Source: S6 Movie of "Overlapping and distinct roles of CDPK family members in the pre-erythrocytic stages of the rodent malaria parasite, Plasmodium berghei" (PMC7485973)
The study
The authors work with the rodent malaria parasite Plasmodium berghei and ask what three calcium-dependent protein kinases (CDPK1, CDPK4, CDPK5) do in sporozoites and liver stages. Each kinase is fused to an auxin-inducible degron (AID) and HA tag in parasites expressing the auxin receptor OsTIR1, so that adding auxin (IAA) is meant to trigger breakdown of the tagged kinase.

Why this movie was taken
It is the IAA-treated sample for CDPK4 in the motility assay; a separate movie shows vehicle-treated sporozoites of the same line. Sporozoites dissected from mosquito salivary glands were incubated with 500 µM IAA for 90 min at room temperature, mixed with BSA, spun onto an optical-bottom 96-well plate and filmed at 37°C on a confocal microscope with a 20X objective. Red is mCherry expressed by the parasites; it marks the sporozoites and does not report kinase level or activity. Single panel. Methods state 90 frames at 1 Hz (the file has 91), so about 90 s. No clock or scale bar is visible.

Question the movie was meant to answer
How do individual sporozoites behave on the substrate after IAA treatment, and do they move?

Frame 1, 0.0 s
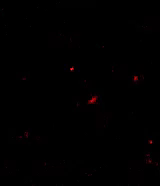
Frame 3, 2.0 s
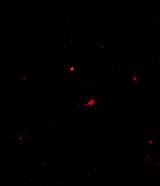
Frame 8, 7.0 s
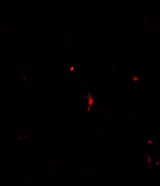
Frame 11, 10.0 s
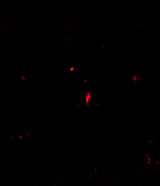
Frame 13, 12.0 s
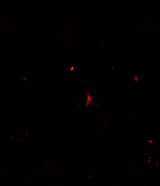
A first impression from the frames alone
The restless sporozoite may be barely attached: its pivoting and rolling are close to passive motion. The frames show a cell that swings both ways, rolls and shifts sideways, but its centre stays within about a third of a body length. The notes favour a loose, small tether. A settled, unattached crescent moved by thermal motion is a serious rival: the earlier estimate found typical turns of about 20° in six seconds close to those of a free rod of this size at 1 Hz. The biological meaning would differ. A failure to form adhesions (secretion or adhesin display) would leave a drifting cell, whereas a motor or adhesion-release failure would leave a held one. The frame interval matters: if it is really longer than 1 s, as the companion glider's excessive apparent speed suggests, the same confinement and turning become less than free motion predicts, which favours a tether. Attachment is therefore inferred, not shown.

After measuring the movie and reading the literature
Auxin-treated malaria parasite wobbles on a loose tether
In this movie the one clear auxin-treated malaria sporozoite jiggles over short times about as much as heat alone might move it, yet it stays near one spot and swings about a point on its body, so it is probably loosely tethered and not drifting freely.

What is missing comes first. No killed or actin-inhibited control, flow test or contact image exists, so neither attachment nor passivity can be proved. Depletion of CDPK4 itself is not shown in the degradation figures opened. Everything below concerns one cell.

A malaria sporozoite normally glides in circles on glass. The only clear cell in this auxin-treated film does not: it swings, probably rolls, and shifts on the spot. The first reader asked whether it is attached or just a settled crescent moved by heat.

The description holds. The centre keeps within 7-8 px for 91 frames, the axis swings over 35-110 degrees with no net turn, and fixed spots barely move. The projected bend changes side near frame 36.

Over a few frames the motion is diffusive and of about the size predicted for a free rod, if frames are 1 s apart. Over longer times it does not spread. Free diffusion with the same short-time motion was rejected in all 15 lag windows tried (P 0.005 or less). The quietest point sits a quarter length off centre, at the same place in both halves of the movie, beyond chance (P=0.0005). The same test finds the visibly held end of a cell in S4 and nothing in a drifting cell in S8. A loose tether is the best reading; heat as the cause of the wobble is inferred from size alone.

Several results limit this. Angle is compatible with free rotation (P=0.13). Halving the assumed short-time slope lets free motion explain the spread, though not the plateau (P=0.10). The plateau test misses the held S4 cell (P=0.63) and has little power for slow tethers, so passing as 'free' does not mean unattached. Of seven cells tested in the other auxin movies, none repeats the full pattern. Some tumble and leave focus, but these are hand-picked cells of other kinase lines and no proportion follows.

The gliding S5 cell moves about 24 px per frame, too fast for 1 Hz at a likely scale. If S6 was equally slow, free motion is less tenable.

The paper calls such cells attached or waving, pools them by eye, and shows no floating class. Others already separate floating from waving. The cell is an ordinary waving sporozoite; what is added is one measured track and the caution that eye scoring cannot tell active from passive waving.

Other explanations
(1) Settled, wholly unattached crescent: about 12%. For: thermal-sized short-time motion, angle fits free rotation, and a strongly wall-slowed cell (0.2 of bulk, true 1 Hz) matches the spread alone (P=0.155 at 0.38 um/px, 0.56 at 0.5). Against: plateau and stable off-centre pivot. (2) Weak active waving or patch movement by the motor: about 25%, compatible with a tether. For: coarse angular steps correlate +0.35 (smoothing contributes). Against: no net or sustained turn. Not separable without inhibitors. (3) Held by debris or gel, not adhesion: about 10%, untested. (4) Firm hold at both poles: under 3%; the cell turns and its projected bend flips. (5) Drift, compression or segmentation artefact: under 2%; spots still, thresholds agree. These can overlap, so they do not sum to 100%.

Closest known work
Nearest: PMC6498664 (opened, passages): wild-type P. berghei sporozoites split by software into floating, stationary (fixed or waving by one tip) and circling; floating is random fluid-driven movement; waving was seen mostly in media that do not allow circling. Same distinction and same waving state; differs in using media changes, not a kinase line. PMC7485973 (source, opened, passages): same movie, waving/attached class. PMC5438254 (opened, passages): LIMP-null sporozoites mostly float; different gene. PMC8557484 (opened, passages): waving and floating scored separately; loss of TRAP and TREP lowers waving. PMC3406075 (abstract only): TRAP cleavage and disengagement. Left as new: only a frame-by-frame test of one CDPK4-aid+IAA cell against free diffusion, and its quarter-length pivot. Hegge 2009, cited by these papers, was not found in my search.

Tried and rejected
Free diffusion for position (rejected for S6). Confinement of angle (not shown). My first listing of S8 centre, S8 top-left and S4 mid as repeats is withdrawn: position ratios and P are 0.51/0.15, 0.34/0.048 and 1.01/0.63. In angle S8 centre (P=0.025) and top-left (P=0.004) are restricted but have no off-centre pivot (P=0.50, 0.28). S8 right, which turns widely, gives position P=0.14 and pivot P=0.022, so the pivot test is imperfect. Absolute thermal prediction as proof (scale unknown). Frame interval: S5 advances a median 108 deg or 24 px per frame, about 9 um at 0.38 um/px, above the usual 1-3 um/s; so several seconds per frame is likely for S5, aliasing-prone and unmeasured for S6. The likelihood script stopped before its null and the S4 cells. The static S4 cell's angle is meaningless (round mask). No vehicle non-glider was tested.

